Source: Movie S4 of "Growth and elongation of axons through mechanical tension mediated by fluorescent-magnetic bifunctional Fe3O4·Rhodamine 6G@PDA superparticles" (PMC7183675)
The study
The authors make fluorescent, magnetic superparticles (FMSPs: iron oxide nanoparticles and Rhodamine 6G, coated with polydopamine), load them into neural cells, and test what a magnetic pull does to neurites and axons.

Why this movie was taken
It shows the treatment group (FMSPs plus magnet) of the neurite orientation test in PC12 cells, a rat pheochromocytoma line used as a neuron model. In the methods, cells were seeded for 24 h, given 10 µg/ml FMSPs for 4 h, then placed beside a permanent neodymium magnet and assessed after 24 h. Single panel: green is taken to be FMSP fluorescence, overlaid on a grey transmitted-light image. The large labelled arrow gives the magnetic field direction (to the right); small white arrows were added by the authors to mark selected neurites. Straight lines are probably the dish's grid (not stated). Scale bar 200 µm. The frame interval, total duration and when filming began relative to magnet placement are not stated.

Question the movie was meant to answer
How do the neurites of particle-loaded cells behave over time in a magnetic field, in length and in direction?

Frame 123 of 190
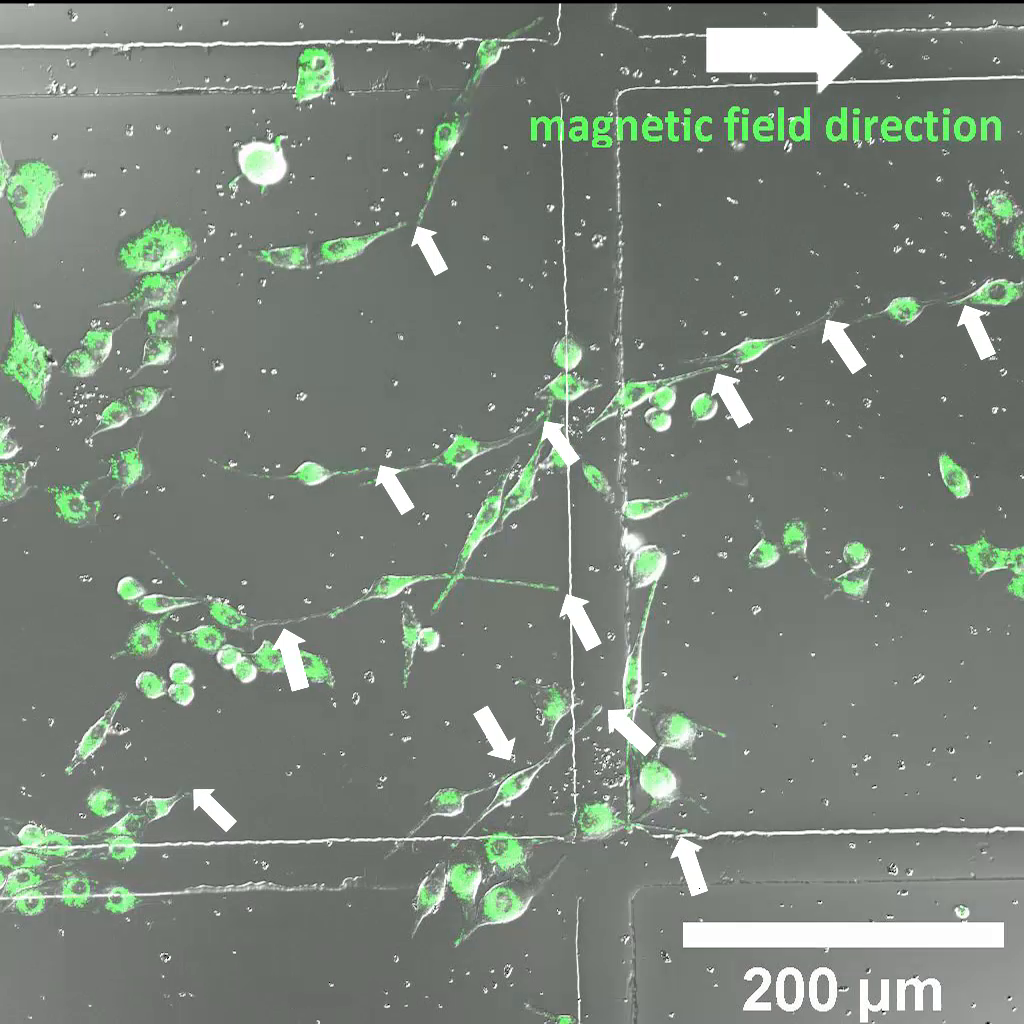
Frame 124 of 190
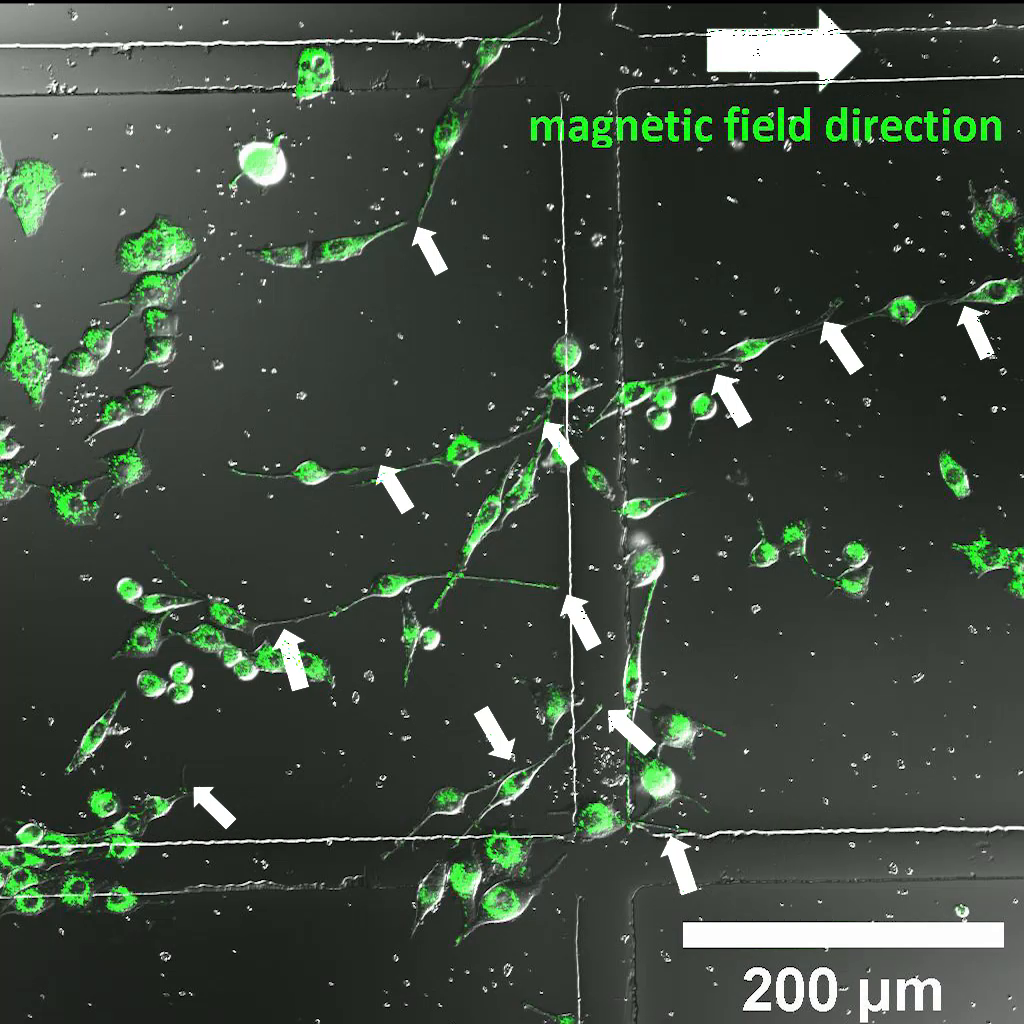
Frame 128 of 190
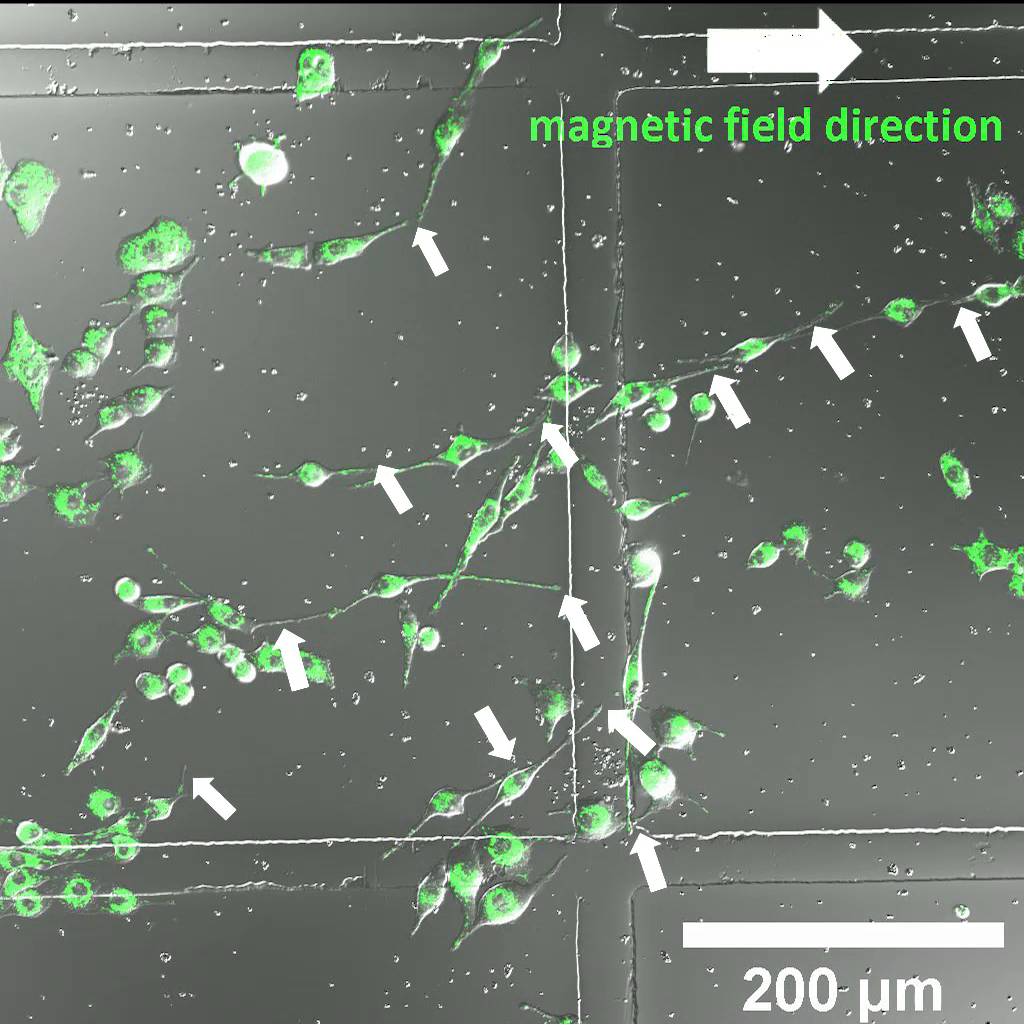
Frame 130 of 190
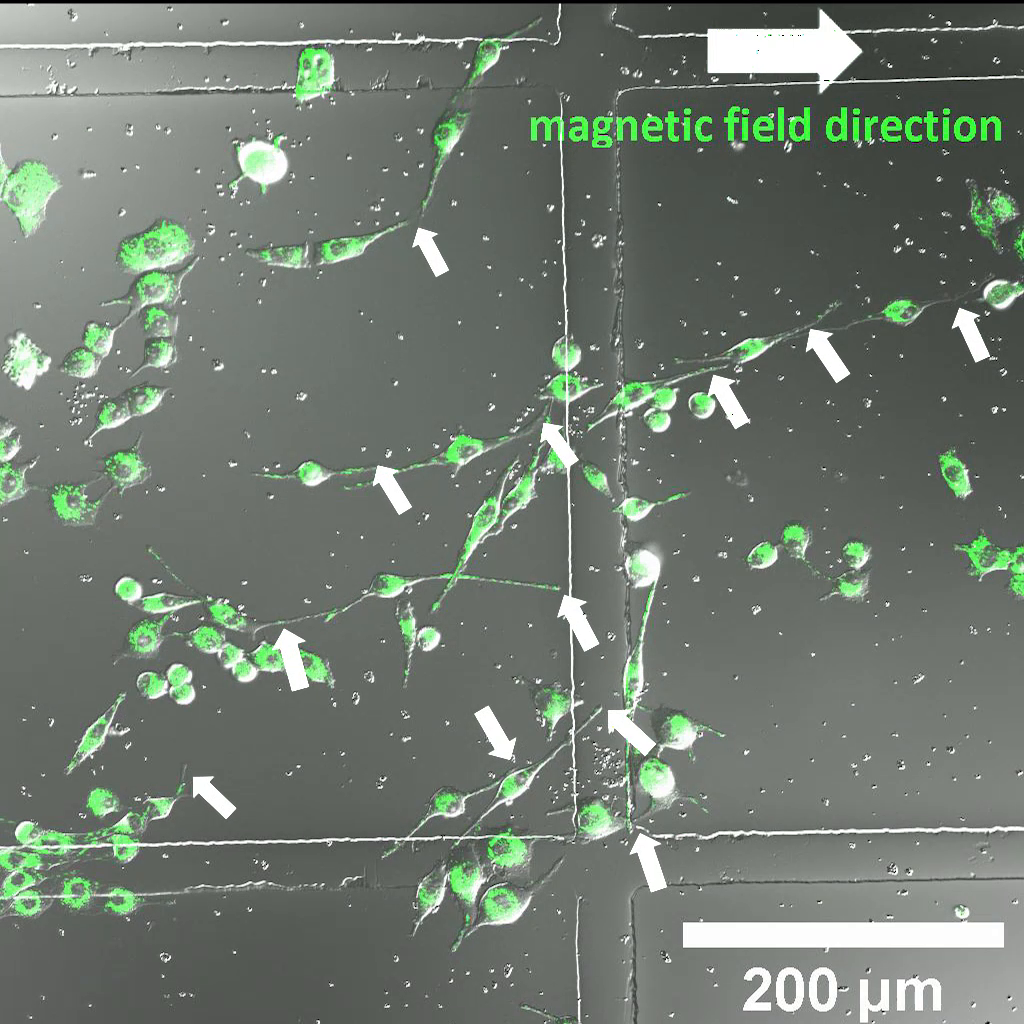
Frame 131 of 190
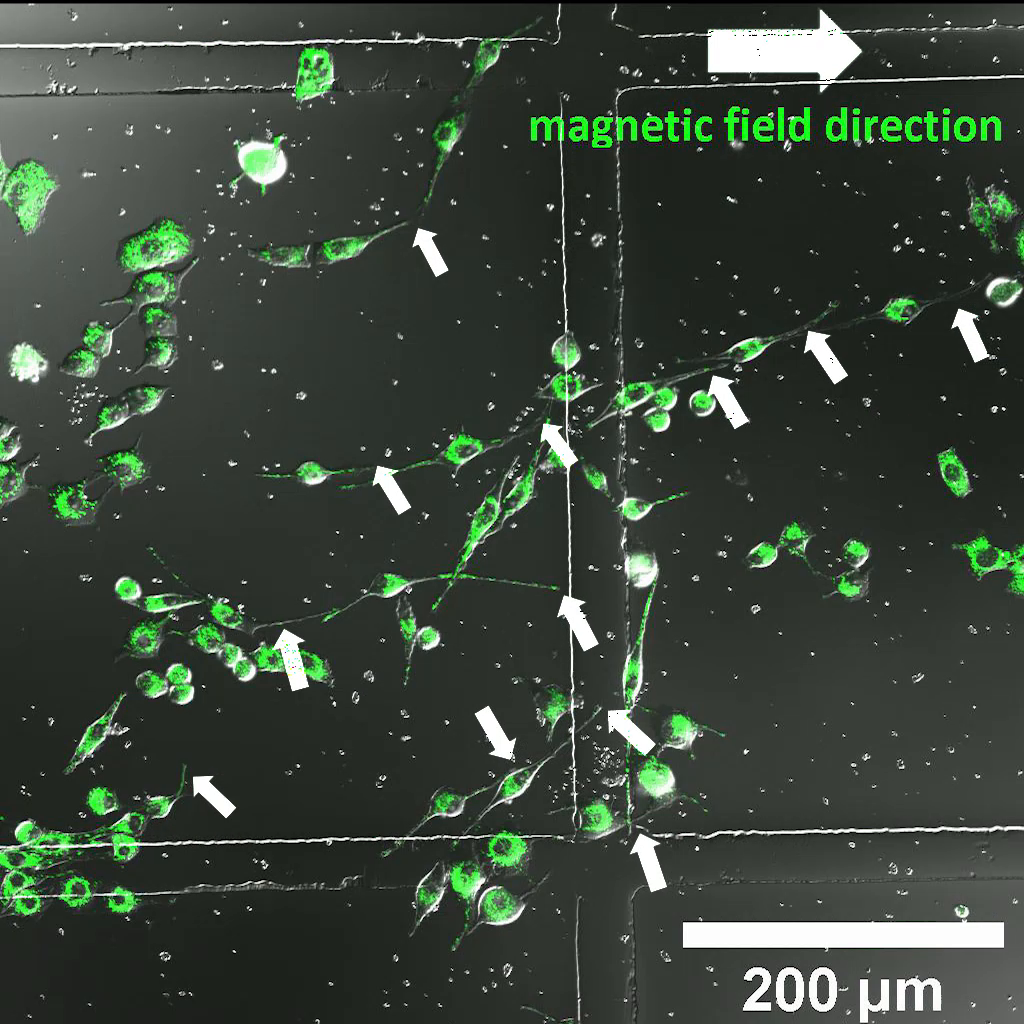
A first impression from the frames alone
Forked neurite keeps the branch that reaches a neighbour and loses the free, FMSP-bearing branch. Seen: until about frame 115 the neurite ends in a free, slightly hooked tip beside the next chain cell. By frames 120-124 a second, thinner branch links to that cell. Both branches coexist through frame 131, and the free branch carries visible FMSP signal. By frames 135-136 the free branch is gone, while the thin contact branch remains as a continuous link. Both branches belong to one cell and point almost the same way relative to the field, so this works as an internal comparison: contact predicts survival better than orientation or visible loading. Known: branches of one neuron compete, and contact or adhesion can stabilise one. Inference: the neighbour contact outweighed the pull, or tension moved onto the linked branch. This is a single case.

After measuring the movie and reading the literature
A forked neurite drops one old prong
In one particle-loaded PC12 cell, one prong of a forked process suddenly pulled in while a thin link to its sister cell stayed; that second prong was not new, the link later broke too, and one fork cannot show that contact decided which prong survived.

What the claim lacks comes first. It rests on one fork; many scored forks and a cut of the link are missing, and the one partial no-magnet comparison goes against it. In Movie S1 a newly divided PC12 cell has a link to its sister and a separate free process, and the link breaks as the free process also disappears, by frames 35-36.

The first reader saw a forked neurite lose a free prong while a new prong touching a neighbour survived. The loss is real. Ridge contrast along the free prong is 69-71 at frames 133-134 and 3 at frame 135. As 133 and 134 are near-duplicates, the roughly 24 µm withdrawal took one image interval. The link is still there, though fainter from frame 136.

The history is different from the one proposed. The two cells are sisters from a division at frame 10, and the rear sister already shows two prongs at frames 24-28. The lower is seen again from frame 39-40 and runs under the authors' white arrow, with stubs on both sides of it, until the arrow slides away at frames 115-123. So the second prong is old. When it first touched the sister is hidden; early contact is likely but not seen. The upper tip meanwhile lay at a speck that was there before the prong and stays after it, although from about frame 112 the tip splayed past it. Adhesion, recoil and force are inferred.

The internal comparison fails. The prongs differ in angle (38-45 against 0-14 degrees) and carry similar green signal (1.6±1.8 and 1.1±1.2). Ownership of the link is unresolved: when it opens, the front cell keeps the longer piece. It opens at frames 143-144, near 169, and from about 185 to the end. Elsewhere a neurite with an uncontacted tip lasts until about frame 170, though its shaft crosses another neurite. In favour of the first reader, the linked prong did outlast the free one here.

The source paper does not report the event in the passages read; Figs 1 and 6 show the setup, angles and lengths. Prongs of split growth cones often collapse within hours (PMC8714070), and sibling withdrawal is long described (PMC3911915). This is an ordinary event, and the apparent sequence came largely from an overlaid arrow. Raw unmarked movies, known frame intervals and many forks with and without magnet would be needed.

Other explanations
1. Contact stabilises one prong and the other is lost by competition (about 10%). For: in 1 of 1 fork the linked prong outlasts the free one. Against: the link opens 8 frames later and finally from about f185; in S1 a sister link breaks by f35 as a free process also disappears; a long neurite with an uncontacted tip lasts from f4 to about f170 (its shaft crosses another neurite, so it is not a clean case). The timing of contact is hidden by the arrow, so this is not excluded.
2. The prongs belong partly to different cells, the link being largely the front cell's trailing process (about 60% for the distal link; compatible with the best explanation). For: on breaking, the front cell keeps the longer piece (f143-144, f185-190); in S1 the link also stays mostly with one sister. Against: the rear cell does have two prongs at f24-28, and a joined process can break anywhere.
3. The better aligned prong is favoured by orientation or magnetic pull (about 5%). For: survivor about 25 degrees closer to the field. Against: the prongs coexist for about 100 frames; no matched control.
4. Shared tension moves from one prong to the other (about 10%). No force readout; untested.
5. The loss itself is an overlay, focus or repeat artefact (about 2%). Debris in focus, drift <=0.7 px, area uncovered at f135. The claimed appearance of the link at f120-124, however, coincides with the arrow moving off.

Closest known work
Nearest opened: PMC8714070 (passages), mouse hippocampal neurons in time-lapse; branches from growth-cone splitting have a high risk of collapse within hours (HR 5.0), those from filopodia persist. Same: one prong of a split process is lost. Differs: primary neurons, no magnet or particles, contact not the variable.
PMC3911915 (passages): outgrowth of one branch is often accompanied by withdrawal of siblings; modelled as tubulin competition. Same: siblings with unequal fate. Differs: a model, and no growth spurt of the survivor was seen here.
PMC5478281 (abstract only): axon tension and zippering. Same: process-on-process adhesion. Differs: olfactory axons, no branch choice.
PMC7183675 (source, passages): no report.
Left as new: only the setting (FMSP-loaded PC12 sisters under a magnet), 1 event.

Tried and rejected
First crops missed the fork and were redone. 'Prong new at f120' rejected by zooms; my own first wording, that contact long preceded the loss, was narrowed because the arrow hides the middle of the link in every frame checked up to about f118. 'Link unchanged at the loss' was also narrowed: it dims from f136. Matched angle and unequal loading failed. Drift, duplicates and display changes checked. Early ROI values (before about f60) include cell body and arrow edges, and the link ROI beside the fork may include the free prong, so timing rests on zooms. Gaps of 8-13 px at f147-158 are near noise and not counted; the f145/146 gap lies partly beside the arrow. Searches found no closer case.

